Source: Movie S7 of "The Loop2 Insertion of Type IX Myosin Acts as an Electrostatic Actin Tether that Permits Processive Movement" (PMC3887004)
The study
The authors purify head (motor domain) constructs of the single-headed Caenorhabditis elegans myosin IX from insect Sf9 cells and compare the full head with versions lacking either of two class-specific regions, the N-terminal extension or the loop2 insertion, in in vitro motility assays with rabbit muscle actin.

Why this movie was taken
It is an example of the quantum dot (Qdot) stepping assay for headΔext, the construct lacking the N-terminal extension. There are no cells. Actin filaments labelled with TRITC-phalloidin (apparently the red channel) are fixed to the coverslip by inactivated myosin II. Biotinated headΔext, premixed with streptavidin-coated Qdots 525 (apparently the green channel), is added with 2 mM ATP. The stated mixing ratio is 2 Qdots per myosin, so most Qdots should carry at most one myosin. Single small field, TIRF-objective microscope; images were recorded every 5 s according to the methods. The file may repeat frames. No clock or scale bar is known.

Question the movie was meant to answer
How do Qdots carrying this construct behave in relation to the actin filament over time?

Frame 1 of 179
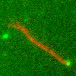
The assay reduces actin-based transport to a track, a motor and fuel. An actin filament, marked by TRITC-phalloidin and held down by inactivated myosin II, is offered to single myosin IX heads with ATP. A myosin head binds actin, swings its lever as it releases phosphate and ADP, then lets go when ATP binds. Two-headed processive myosins avoid diffusing away because one head holds while the other steps. Myosin IX has one head, so it needs another way to stay on the track; in earlier work on class IX myosins, the large loop2 insertion was proposed as an actin tether. This construct keeps loop2 but lacks the N-terminal extension, so the test is whether a head without it can still carry its Qdot along actin.

At the start, one Qdot colocalises with one tip of the filament, consistent with a headΔext motor bound there, while the rest of the track carries no obvious cargo. A single frame cannot show whether it is about to travel, has finished a run, or is simply stuck, and the filament's polarity is unmarked. Another bright Qdot lies clear of the actin, probably adsorbed to the glass; if it stays put, it will serve as a reference against drift.

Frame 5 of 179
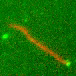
The Qdot at the filament tip has not moved measurably, so this headΔext motor, if it is what holds the Qdot there, is neither carrying it along the actin nor losing it. The file shows the same image four times before a new one appears, so this is probably a single recorded step of about 5 s.

Even that short hold is informative: at 2 mM ATP, a conventional single myosin II head typically leaves actin within milliseconds. Staying put would require a long-lived attachment, rapid rebinding, or a tether such as loop2, but a Qdot stuck to the glass beside the tip would look the same. The off-actin Qdot also keeps its place, arguing against stage drift. The filament's opposite end lies slightly differently, perhaps because it is loosely held by the inactivated myosin II and fluctuates thermally, though the change is close to the noise.

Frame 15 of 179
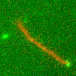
The Qdot is still neither transported nor released: over about three new recorded images, roughly 15 s, it stays at the same filament tip within the localisation noise, as does the off-actin reference Qdot. If headΔext is bound there, its attachment now outlasts many possible ATPase cycles without net travel. Because this end of the actin is itself immobile, a Qdot stuck to the glass would still look the same.

The clear change is in the track. The opposite, cargo-free end first lies bent to one side, then swings into a new orientation between two successive images, leaving the rest of the filament in place. This strengthens the earlier suspicion that this end is loosely held. It probably lost a contact with inactivated myosin II and relaxed its bend, with thermal motion setting its new position. The end then looks fainter and shorter, perhaps because it lifts out of the thin TIRF field. Pulling by an unlabelled active head remains possible, but no Qdot travels with it.

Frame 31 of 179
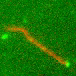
Actin's cargo-free end keeps swinging about a fixed point while the Qdot at the other tip shows no net travel. Over about four new recorded images, roughly 20 s, this end folds over toward the off-actin Qdot, swings partly back, then folds again. My earlier idea of a single lost contact and relaxed bend looks too simple. Reversal fits thermal bending beyond the last firm inactivated-myosin contact, perhaps with brief re-catching on the surface, since the bend is rather sharp. The end also regains its length, so its earlier shortening was probably lift out of the TIRF field, not actin loss.

The swings act as a test of attachment. A faint Qdot near this end stays put as actin moves away, so it is probably on the glass. Actin also comes up to the bright off-actin Qdot and leaves again, with no lasting capture. The tip Qdot gets no such test, because its end stays immobile: a long-lived headΔext attachment and glass adsorption both remain possible.

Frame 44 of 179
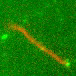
HeadΔext still gives no sign of transport: across about four new recorded images, roughly 20 s, the Qdot keeps its place at the actin tip, as does the off-actin reference. Since the first frame it has held for something like 60 s without net travel or release. The rest of the track still gains no clear cargo, so nothing here shows a second motor arriving or moving along it.

Actin's loose end lifts slightly, folds toward the off-actin Qdot, swings back and then rises again, ending closer to the line of the fixed shaft with its bend softened. The fold is therefore reversible, not a permanent kink or break. Repeated reversals about much the same hinge fit thermal bending beyond the last inactivated-myosin contact better than a motor pulling steadily in one direction. The diffuse tip probably reflects motion during the exposure or lift from the TIRF field. The cargo end stays fixed, so glass adsorption remains untested.

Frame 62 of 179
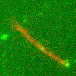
HeadΔext still shows no transport: over five new recorded images, roughly 25 s, the tip Qdot neither travels nor leaves, now after roughly 85 s in all. A faint Qdot-channel spot near the middle of the actin brightens slightly but keeps its place, so my earlier view of an otherwise cargo-free track needs softening. It may be a weakly emitting or blinking Qdot, bound to actin or the glass below, although signal from the actin label could contribute. A visible brightening is not evidence of arrival or stepping.

Actin's loose end folds until it reaches the off-actin Qdot, then by the next new image has swung out almost in line with the shaft. It bends slightly and straightens again, its tip diffuse. That Qdot again fails to hold it, so any contact is brief or non-binding. Such rapid reversals still favour thermal bending over sustained motor pulling.

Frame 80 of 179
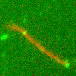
HeadΔext now appears to be carrying cargo. A Qdot lands on the actin near its loose end, absent in one recorded image and bright in the next. It then moves toward the fixed end in each of the next three images, covering about a tenth of the filament in roughly 15 s. Its unequal displacements are all in one direction; the first may include some actin swinging. The off-actin Qdot and filament shaft keep their places, so this is travel along the track, not drift or filament sliding.

Remaining bound while advancing suggests that a head can move processively without its N-terminal extension, perhaps held by loop2 between power strokes. One-dimensional diffusion or several heads on the Qdot remain possible. Earlier work found that this worm myosin IX moves processively toward actin's plus end [PMC9775386]. If headΔext keeps that direction, the fixed tip is the barbed end, and its stationary Qdot could have finished a run there.

The mid-filament spot has faded, so its brightening was transient.

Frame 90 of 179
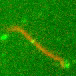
HeadΔext keeps carrying its Qdot along actin toward the same end as before. It advances in each of the next three recorded images by similar distances, covering roughly 15% of the filament in about 15 s. Six successive displacements in one direction make unbiased one-dimensional diffusion less likely and favour repeated power strokes, with an actin tether, possibly loop2, probably holding the head between them. The loose end straightens and refolds meanwhile, but the Qdot gains distance from it, so actin bending cannot account for the run. How many heads the Qdot carries remains unknown.

The stationary tip Qdot finally gets its attachment test. In the newest image the actin end there bends away, probably after losing an inactivated-myosin contact, while the Qdot and a dimmer Qdot-channel spot touching it keep their places. They are therefore probably held by the glass, which weakens my suggestion of a finished run, though a headΔext link that has since broken is not excluded.

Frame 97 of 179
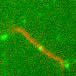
HeadΔext continues its run without pausing or letting go. The Qdot makes two near-equal advances along actin toward the anchored end in the two new recorded images, covering roughly 14% of the filament in about 10 s. That is slightly faster than before, though too few images to establish acceleration. The Qdot is now past the filament's middle, with eight successive displacements in one direction and roughly 40% of the track covered since landing.

Both of these displacements are larger than the Qdot's own diffraction-limited spot, so well over 100 nm, whereas a myosin power stroke is typically around 10 nm or a few tens at most. Each 5 s interval therefore probably hides many ATPase cycles, with the head rebinding before its cargo escapes. This supports processivity without the N-terminal extension; loop2 tethering remains a guess.

The loose end straightens and refolds while the Qdot advances, so the two motions are independent. At the opposite tip, actin stays bent away from the stationary Qdot, strengthening the case that glass holds it.

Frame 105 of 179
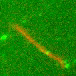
HeadΔext is still carrying its Qdot toward the anchored end, but at an uneven pace. In the first new recorded image the Qdot advances about 5% of the filament, and in the next about 6%. This makes ten successive displacements in one direction, covering a little over half the track since landing. The shorter advance gives no support to my earlier hint of acceleration: over the run so far, single advances have ranged from about 2% to 7%. Such variation is expected if attachment and ATPase cycling are stochastic, perhaps with brief unresolved pauses or slips, though small actin movements could contribute.

Actin's loose end swings almost into line with the shaft and stays nearly straight in both new images while the Qdot advances, so its bending is not driving transport. Near the opposite tip, actin remains beside the stationary Qdot without clearly realigning with it. The run still favours processivity without the N-terminal extension, but not necessarily by a single head.

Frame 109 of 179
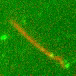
HeadΔext carries its Qdot onward again, making its eleventh successive advance toward the anchored end. The interval contains only one new recorded image, probably about 5 s later, and the Qdot moves about 7% of the filament in it, in line with its recent pace. It has now covered roughly 60% of the track since landing. Repeated ATPase cycles without losing the cargo still best explain this, though one or several heads could be responsible.

The track changes shape just ahead of the motor: actin between the Qdot and the anchored end goes from a gentle curve to a sharper bend. That segment is probably slack between inactivated-myosin contacts and moving thermally; a push from the working motor is possible, but one image cannot show it. The lateral shift is much smaller than the Qdot's advance along the actin, so bending alone cannot account for the displacement. The loose end stays nearly straight, and the glass-held Qdots keep their places, arguing against drift.

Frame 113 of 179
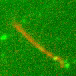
HeadΔext makes a twelfth successive advance, still without letting go. In the single new recorded image, the Qdot moves another 7% or so of the filament toward the anchored end, matching its previous pace. It has now covered roughly two-thirds of the track since landing, and under a quarter remains. Its new position lies where actin already ran one image earlier, so it follows the track rather than being swept sideways, consistent with continued ATPase cycling by one or several heads.

Just ahead of the motor, actin straightens, leaving the main turn closer to the tip. The sharper bend was therefore temporary and fits thermal motion of slack actin better than a steadily growing push. The loose end looks shorter by about the distance the Qdot advanced, so filament sliding is worth considering. However, the anchored tip does not extend and the Qdot draws nearer to it, so the loose end has more likely bent or lifted out of the TIRF field. The glass-held Qdots keep their places.

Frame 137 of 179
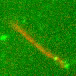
HeadΔext has stopped moving its Qdot but has not released it. After twelve advances of about 2-7% of the filament, the Qdot keeps its place through seven new recorded images, roughly 35 s, with actin still continuing beyond it. This is therefore an arrest before the track's end, not a finished run. At the previous pace it would have reached the tip within about three images.

An inactivated myosin II anchoring the actin here could block the path, the Qdot could have stuck to the glass, or the head could be held in a tightly bound or inactive state; the images cannot choose between these. The Qdot is nearly as still as the glass-held reference, which argues against free diffusion along a tether, and the abrupt stop means the run was not uniformly processive.

Actin's loose end regains its length, folds toward the off-actin Qdot and swings back, confirming that the earlier shortening was bending or lift, not sliding. None of this moves the stalled Qdot.

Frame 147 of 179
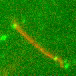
A second Qdot now lands near actin's loose end, while the first stays stalled. Over three new recorded images, roughly 15 s, a diffuse Qdot signal first appears at the loose tip and is gone in the next image. A bright, compact Qdot then sits just inside that tip, with a little actin beyond it. The diffuse signal may have been a Qdot moving with the tip or only briefly held; blinking means the two signals could come from one Qdot or two.

Capture on actin through headΔext fits the position, but one image cannot exclude glass beneath. This is close to where the earlier run began, so movement toward the anchored end would show that transport in that direction is repeatable on this track.

The first Qdot has now held for about 50 s. The loose end bends and straightens without dislodging it, so its arrest is long-lived, but whether the head, an obstacle or the glass holds it is still unresolved.

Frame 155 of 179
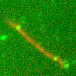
The second Qdot is mobile and probably coupled to actin, so it did not simply land on the glass. In the first of two new recorded images, roughly 10 s in all, it sits about a spot's width to one side of the visible actin. In the next it is back on the filament, nearer the anchored end and with more actin behind it. Either the loose end swung between the exposures of the two channels, carrying the Qdot with it, or headΔext briefly let go and was recaptured.

Its net advance along the shaft is only about 5% of the filament, in the same direction as the first run. That is a hint of repeat transport, but actin swings sideways here while its loose end unfolds almost into line, so this could account for part of the displacement. Continued advance along the steadier shaft would settle it.

The first Qdot remains stalled, now for about 60 s, so motion of the loose end and a second cargo upstream do not free it.

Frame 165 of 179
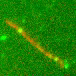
A second headΔext-linked Qdot is now probably travelling along actin, but slowly. Over three new recorded images, roughly 15 s, it barely moves at first, then advances in two small displacements, a little under 5% of the filament in all, against mostly 4-7% per image in the first run. Its path is mostly along the shaft and again toward the anchored end. The loose end swings well to one side and back into line while the Qdot stays on the actin and ends further on, so swinging alone does not explain the net advance. This strengthens the earlier hint of repeat transport, which is expected if filament polarity sets the direction.

The slower pace may reflect pauses, a less active head, or several heads interfering. This cargo is clearly brighter than the first, so it may be more than one Qdot, with more than one head. Diffusion is not fully excluded.

After about 70 s of arrest, the first Qdot shifts forward in the newest image by about 1% of the filament, while the glass-held Qdots do not move with it. That is small, but makes firm adsorption to glass less likely. A faint Qdot-channel spot appears on actin just behind it in the last two images, possibly a dim or newly bound Qdot.

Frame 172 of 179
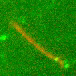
HeadΔext's second cargo probably ends its slow run by leaving actin. In the first of two new recorded images, roughly 10 s in all, the Qdot creeps another 2% or so of the filament along the shaft toward the anchored end, a small but measurable advance much like its last two. In the next it is gone from the whole track. Actin at its last position is still clearly visible, so lifting of the filament out of the TIRF field does not explain the loss, although the loose end does become diffuse and shorter in that image. Qdots blink, however, so one dark image cannot prove detachment; reappearance at or near the same place would argue against it.

If real, release mid-track fits a motor with finite processivity: a head that once fails to rebind, or whose tether lets go, loses its cargo.

The first Qdot perhaps edges forward by another half per cent of the filament, then holds, having gained little more than 1% in about 85 s. The faint spot behind it has vanished, so it was probably a dim Qdot that blinked or left.

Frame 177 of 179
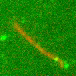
HeadΔext's second cargo stays off the actin: in the one new recorded image, about 5 s later, no Qdot reappears at its last position or elsewhere on the open track. A second dark image makes detachment somewhat more likely than a short blink, though Qdots can stay dark for many seconds, so this is not proof. If the Qdot did detach, both the head's strong binding to actin and any loop2 tether failed, and diffusion carried the cargo away before it could rebind.

The first Qdot keeps its slightly advanced place short of the anchored tip, about 90 s after its run stopped. The two cargoes therefore seem to stop differently, one by arrest and one probably by release. Release may report the motor's own run length; the arrest may come from an obstacle, a locked head or, less likely after the small forward shift, the glass.

Actin's loose end remains diffuse and shifts slightly, consistent with continued thermal motion, while the glass-held Qdots keep their places.

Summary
HeadΔext converts ATP hydrolysis into movement along actin fixed by inactivated myosin II. Times are estimates, assuming 5 s for each of the 50 distinct images. For about 90 s no cargo travels, while actin's loosely held end flexes thermally. By about 95 s a Qdot has landed near that end, and it makes twelve successive advances, covering about two-thirds of the track by roughly 155 s, or about 1% of the filament per second. It then stalls before the anchored tip and stays there to the end, at about 4.1 min, apart from a small forward shift of little more than 1% of the filament near 230 s. A second, brighter Qdot appears near the loose end at about 205 s, creeps in the same direction and disappears at about 240 s, probably by release. The Qdot first seen at the tip is probably glass-bound, since actin bent away without it. Glass-held Qdots and actin drift slowly together by about 3% of the filament length over the whole movie, far too little, and in a different direction, to explain the run.

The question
The movie answers it partly. A headΔext-linked Qdot can bind actin and move along it persistently in one direction: frames 62–113 show landing and the run, with frame 105 late in it. This supports processive movement without the N-terminal extension. Other behaviours are arrest (frames 113–177), slower, less certain travel (147–172), probable release (172–177), and glass-bound Qdots throughout. In the paper's full-head example (Movie S6), a Qdot also appears near one actin end, runs one way and disappears before the other end, so the headΔext run resembles it; one example of each cannot compare their speeds or run lengths. The movie does not prove that one head carries each Qdot, resolve steps, reveal filament polarity, or give speed without a scale. Two cargoes on one filament cannot establish run length, and it contains no loop2-less construct.

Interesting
1. The first cargo stalls just before the persistent bend near actin's anchored end (frames 113–177). An anchoring myosin may block it, or the head may be locked; the glass is less likely, because the Qdot shifts slightly forward near frame 165. The stall is certain, its cause is not. Vary anchor density or use a non-myosin tether, and score stalls against bends.

2. Both mobile cargoes first appear near the loose end (between frames 62 and 80, and by 147), as does the full-head Qdot in Movie S6. Freely moving actin may capture heads better, being less crowded by anchors or the surface. Confidence is low with three events. Map many landings on filaments with known anchors and marked polarity.

3. The second cargo moves more slowly than the first on the same track (frames 155–172), at about 2% of the filament per image against about 5%, and is about one and a half times as bright. It may be more than one Qdot carrying several heads that interfere, or one head may pause more. The speed difference is fairly clear, though loose-end bending adds error. Compare speed distributions as the Qdot-to-myosin ratio rises, and count heads by photobleaching dye-labelled motors.

